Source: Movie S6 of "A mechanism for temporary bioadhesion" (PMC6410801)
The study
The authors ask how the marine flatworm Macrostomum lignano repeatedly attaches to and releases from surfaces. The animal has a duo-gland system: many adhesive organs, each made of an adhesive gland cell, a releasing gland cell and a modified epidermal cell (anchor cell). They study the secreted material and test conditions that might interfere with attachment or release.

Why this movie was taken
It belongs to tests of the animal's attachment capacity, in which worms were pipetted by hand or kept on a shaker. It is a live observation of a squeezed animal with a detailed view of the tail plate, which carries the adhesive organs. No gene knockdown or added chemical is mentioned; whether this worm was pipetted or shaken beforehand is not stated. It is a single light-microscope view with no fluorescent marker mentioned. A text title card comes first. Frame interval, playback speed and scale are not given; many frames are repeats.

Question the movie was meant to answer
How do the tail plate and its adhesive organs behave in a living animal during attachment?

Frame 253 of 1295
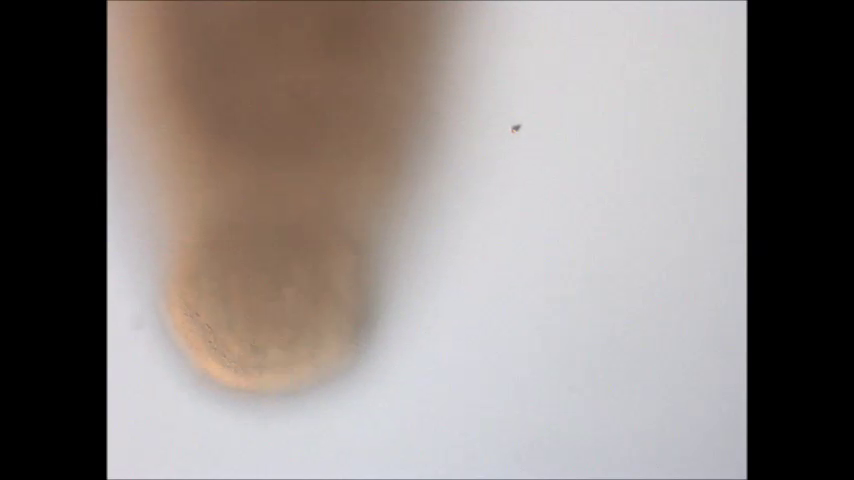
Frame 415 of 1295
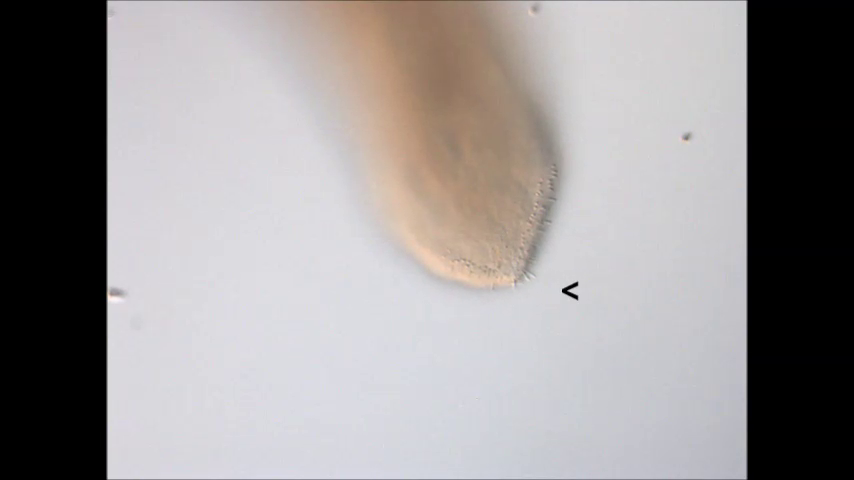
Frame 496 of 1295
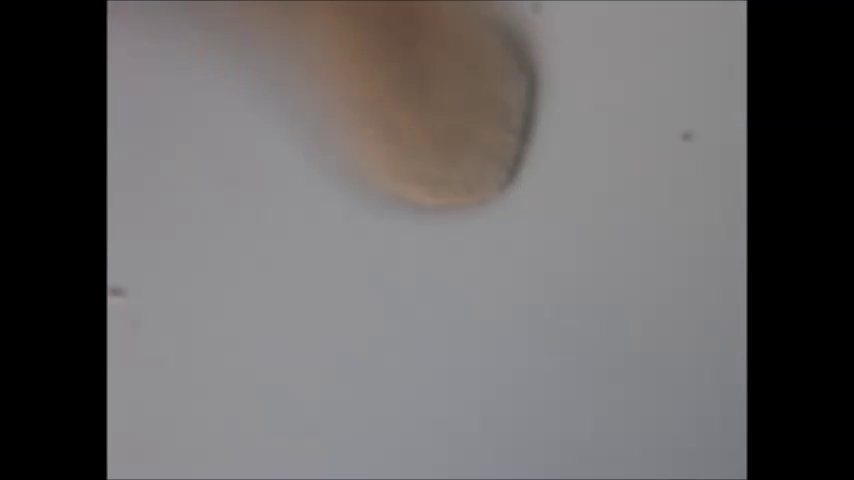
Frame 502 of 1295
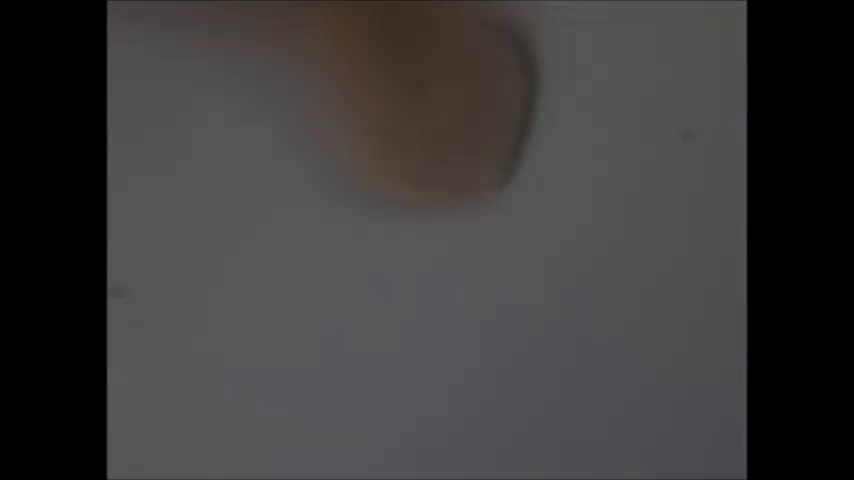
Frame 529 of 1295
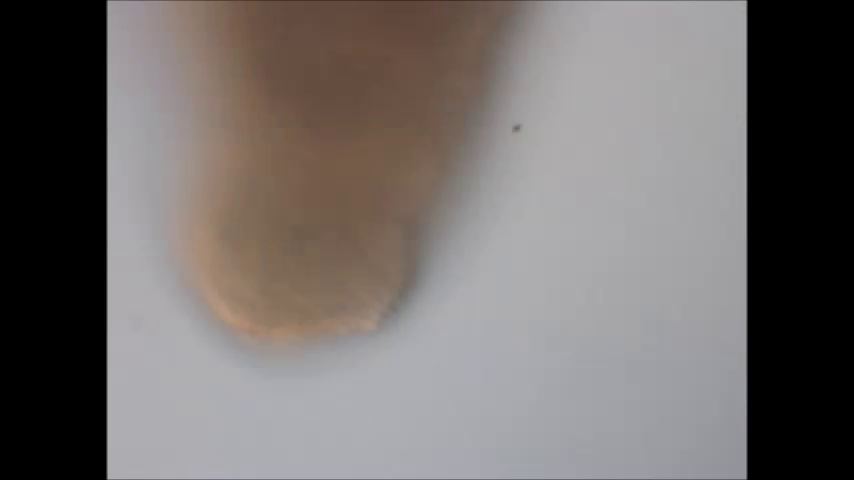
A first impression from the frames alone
The tail leaves the glass in opposite directions: rearward after the first hold, headward recoil after the other two. Seen: in the first release the trunk is thick, the corner disappears, and the rounded tail ends up farther rearward relative to the fixed particle. In the second and third releases the tail moves headward past fixed debris. Established: the authors propose that releasing-gland secretion frees the anchor-cell surface from the glue. Inference: an organ that lets go while the body is not pulling headward is hard to explain by tearing under tension, so release may be active in that case. The two headward recoils could be chemical release, peeling or tearing. The worm may have more than one way to detach. Only three independent events exist, because the second clip replays the first.

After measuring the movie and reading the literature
A worm's tail unsticks while moving backward once
In 1 of the 3 separate releases in this film a squeezed flatworm's glued tail corner lets go while the tail is sliding backward, and in the other 2 the tail springs toward the head; the cause of release was not tested, and the case fits the chemical release the authors already propose.

What cannot be tested comes first: these films give no force, residue or secretion, so the cause of release is open. What is seen is direction. Of three independent releases in S6, one is rearward and two are headward. In S1 and S8 none of three is rearward, so a rearward release is one of six overall.

In the rearward case the worm holds the glass by one tail corner. The trunk thickens to its widest at frame 232, with the corner drawn to a point, yet it holds. The trunk then narrows and the tail edge slides rearward from y=325 to 374 by frame 247, past a corner that is still gripping. Between 247 and 250 the corner goes, and the tail continues to 412. A fixed particle does not move, the field shift is much later, and the replay agrees. In the second event the tail moves about 74 px headward, in the third about 140 px along x.

The first reader's inference is right in a narrow form: tearing under headward pull does not explain event 1. But the corner was not unloaded. The body edge there retracts when freed, and the tail leaves focus at the same moment, so peeling from the other side or lifting remains possible. The same clip has a control: an earlier rearward slide, gap 35-36 px against 42 px at release, did not free the corner, and the corner tissue moved as far (17 against 14 px). That argues against the slide alone being enough, but weakly: one event each, and the gap was larger at release.

Opposite directions do not show two ways of detaching. In S8, worms in a muscle relaxant release headward in both cases with a few percent shortening, so headward recoil need not be muscular. Event 3 begins from a nearly steady posture, as expected if the bond weakens. Event 2 has trunk widening before release, which sits awkwardly with the paper's remark that no contraction was observed during detachment.

The simplest account is one release process, perhaps the secreted factor drawn in Figs 6 and 7, with direction set by body load at that moment. That is inference. The paper already rejects muscular detachment; its figures and Fig. S14 do not show release direction. Cyprids, which detach by twisting or peeling, are the nearest filmed contrast. What is new is small: one clean rearward release. Force measurements and footprint staining over many releases are the tests it needs.

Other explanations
(a) Reverse-shear peeling or lifting: the rearward slide levers the papillae off, perhaps with the tail rising. FOR: larger gap at release (42 vs 35-36 px), papillae bases slide rearward past their tips, retraction on release, abrupt defocus. AGAINST: a similar slide held once; corner tissue moved no farther at release (14 px, 318 to 332) than in the slide that held (17 px, 313 to 330). About 25%; not excluded.
(b) Two distinct ways of detaching (chemical in event 1, tearing in 2 and 3). FOR: opposite directions, trunk widening before event 2. AGAINST: direction alone does not separate modes; relaxant worms also recoil headward (2 of 2); the paper finds no glycocalyx label on footprints. About 8%.
(c) Artefact of stage motion, editing or focus. AGAINST: fixed particle stable, replay agrees. Exact release frame is uncertain because of defocus and frame sampling. About 3% for the direction itself.
(d) Coverslip squeezing drives or assists the rearward slide. No unsqueezed close-up exists to test it. About 4%.

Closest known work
Nearest: PMC6410801 (source, opened): already concludes that release is chemical and not muscular. What is left as new: the direction record, 1 of 3 releases rearward, plus one failed rearward slide in the same hold.
PMC4016567 (opened, passages): attached papillae are bent and stretched under tension; releasing gland hypothesis; mechanism not understood; no release direction in the passages read.
PMC6745481 (Minona, opened, passages): same secretion model; notes Hydra detaches by muscle contraction without a releasing substance; no release movement in the passages read.
PMC3708932 (barnacle cyprids, opened, passages): filmed temporary adhesion, detachment by force through twisting or peeling at the front or rear fringe, sometimes apparently spontaneous. Same kind of observation; different animal, and no releasing secretion is needed in its account.
PMC8621496, PMC9229212: search results only, not opened.

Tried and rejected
Fixed-template tracking through release failed after 241 (0.82 or less, offsets at the search limit); incremental tracking works to 247 only, with quality 0.61-0.70. Stage drift: rejected. First showing of event 2: replaced by the replay because of the fade. Headward recoil as proof of muscle pulling: rejected because of S8. Release with no load: rejected because the corner retracts. Scoring releases in S2 by centroid: not usable.
Measurements that went against my reading: larger gap at release than in the control slide; defocus at release; trunk widening before event 2; 0 of 3 rearward releases in S1 and S8.

